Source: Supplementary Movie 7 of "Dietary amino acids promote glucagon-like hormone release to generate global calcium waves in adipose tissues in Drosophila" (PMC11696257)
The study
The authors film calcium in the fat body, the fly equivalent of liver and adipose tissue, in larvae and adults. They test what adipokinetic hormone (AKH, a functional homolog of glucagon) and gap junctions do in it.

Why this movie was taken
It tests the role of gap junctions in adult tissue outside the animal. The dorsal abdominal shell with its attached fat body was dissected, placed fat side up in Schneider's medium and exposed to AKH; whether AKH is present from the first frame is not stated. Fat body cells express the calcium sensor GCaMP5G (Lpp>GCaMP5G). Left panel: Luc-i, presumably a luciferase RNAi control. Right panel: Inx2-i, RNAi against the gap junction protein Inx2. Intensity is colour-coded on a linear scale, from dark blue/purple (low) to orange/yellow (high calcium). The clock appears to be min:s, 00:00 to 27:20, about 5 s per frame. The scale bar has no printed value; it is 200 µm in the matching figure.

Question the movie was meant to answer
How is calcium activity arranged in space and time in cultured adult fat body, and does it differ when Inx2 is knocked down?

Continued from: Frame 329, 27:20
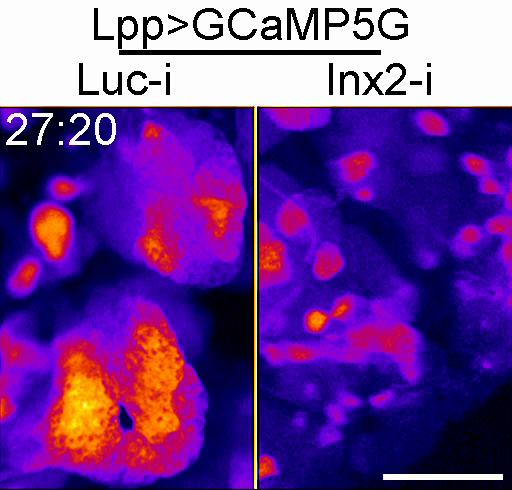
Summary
Adult fat body cells store fat and carbohydrate. In other work, AKH signalling mobilises these reserves and depends on store-operated calcium entry in the fat body (PMC6502815), and innexin channels join the cells' cytoplasms. In the control, calcium is released in zones covering many cells, which travel at roughly 0.5-3 µm/s, split and fuse. In the lower lobe they follow the same path each time: from the outer margin (near 02:40, 08:40, 14:25, 20:20 and 26:00) up the flank, round the apex and down to the cleft, about 340 µm. The passage took about four minutes at first and more than five later. Cells quiet behind the waves, probably while stores or receptors recover, and messenger passing through gap junctions probably recruits cells ahead. The lobe and adjoining tissue fuse by 07:00, 13:05-13:20 and about 20:00-21:00, but the adjoining tissue leads the first merger and follows in the third. The upper lobe has its own shifting foci, so the whole tissue does not fire as one.

In the Inx2 knockdown, cells release calcium throughout, mostly singly or in short clusters, about every four to five minutes and less regularly than in the control. Clusters sometimes join into patches up to about 200-250 µm, near 03:00, 05:00 and 27:20, but no wave sweeps the sheet.

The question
The movie answers this partly. It clearly shows that the arrangement differs: control activity forms recurring, multicellular travelling waves, whereas knockdown activity is a shifting mosaic. The largest active patch at a given moment is typically about 23,000 µm² in the control and 5,000 µm² in the knockdown. Sites 30-65 µm apart rise in close sequence in the control, but in the knockdown they match hardly better than distant ones. Release and rhythm therefore survive while coordination is largely lost. The paper's cultured larval fat body shows the same contrast, and in wing discs Inx2 loss also leaves local sparkles while waves stop within a few cells (PMC4980486). Loss of coupling is the likeliest reason, but one explant per genotype, of different shape, cannot prove it. Without a hormone-free comparison or a known time of AKH addition, this movie cannot show that AKH drives either pattern; in the paper's living adults lacking the AKH receptor, flashing is nearly absent.

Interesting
First, neighbouring control regions keep different rhythms: about five minutes in the large detached-looking cell, under six on the lobe's margin and 7:40 in the adjoining tissue. The fusions may thus be oscillators drifting into coincidence, with gap junctions entraining only nearby cells. Confidence in the periods is high, from three to six cycles each, but low in the mechanism. Locally slowing store refilling by partial SERCA inhibition, or varying AKH, while measuring the intervals would test it.

Second, in the detached-looking group the inner cell leads the large one by about 80 s, then 35 s, then falls 10 s and 40 s behind. That steady slip argues for an independent clock there, whereas the large cell and the outermost one keep a constant lag of about 70 s, as a relay would. Confidence is moderate, because hidden cells could contribute. IP3 uncaging in each cell, with and without Inx2, would show which pairs are coupled.

Third, knockdown cells often seem to hand activity to neighbours or to start together, as at 14:00-14:20. Yet neighbours follow one another no more often than in time-shuffled traces, so most of these sequences could be chance. A few real relays may remain, because a minority of near pairs do match. Confidence is moderate in one explant. Measuring dye transfer, checking how much Inx2 remains and knocking down other innexins would settle it.

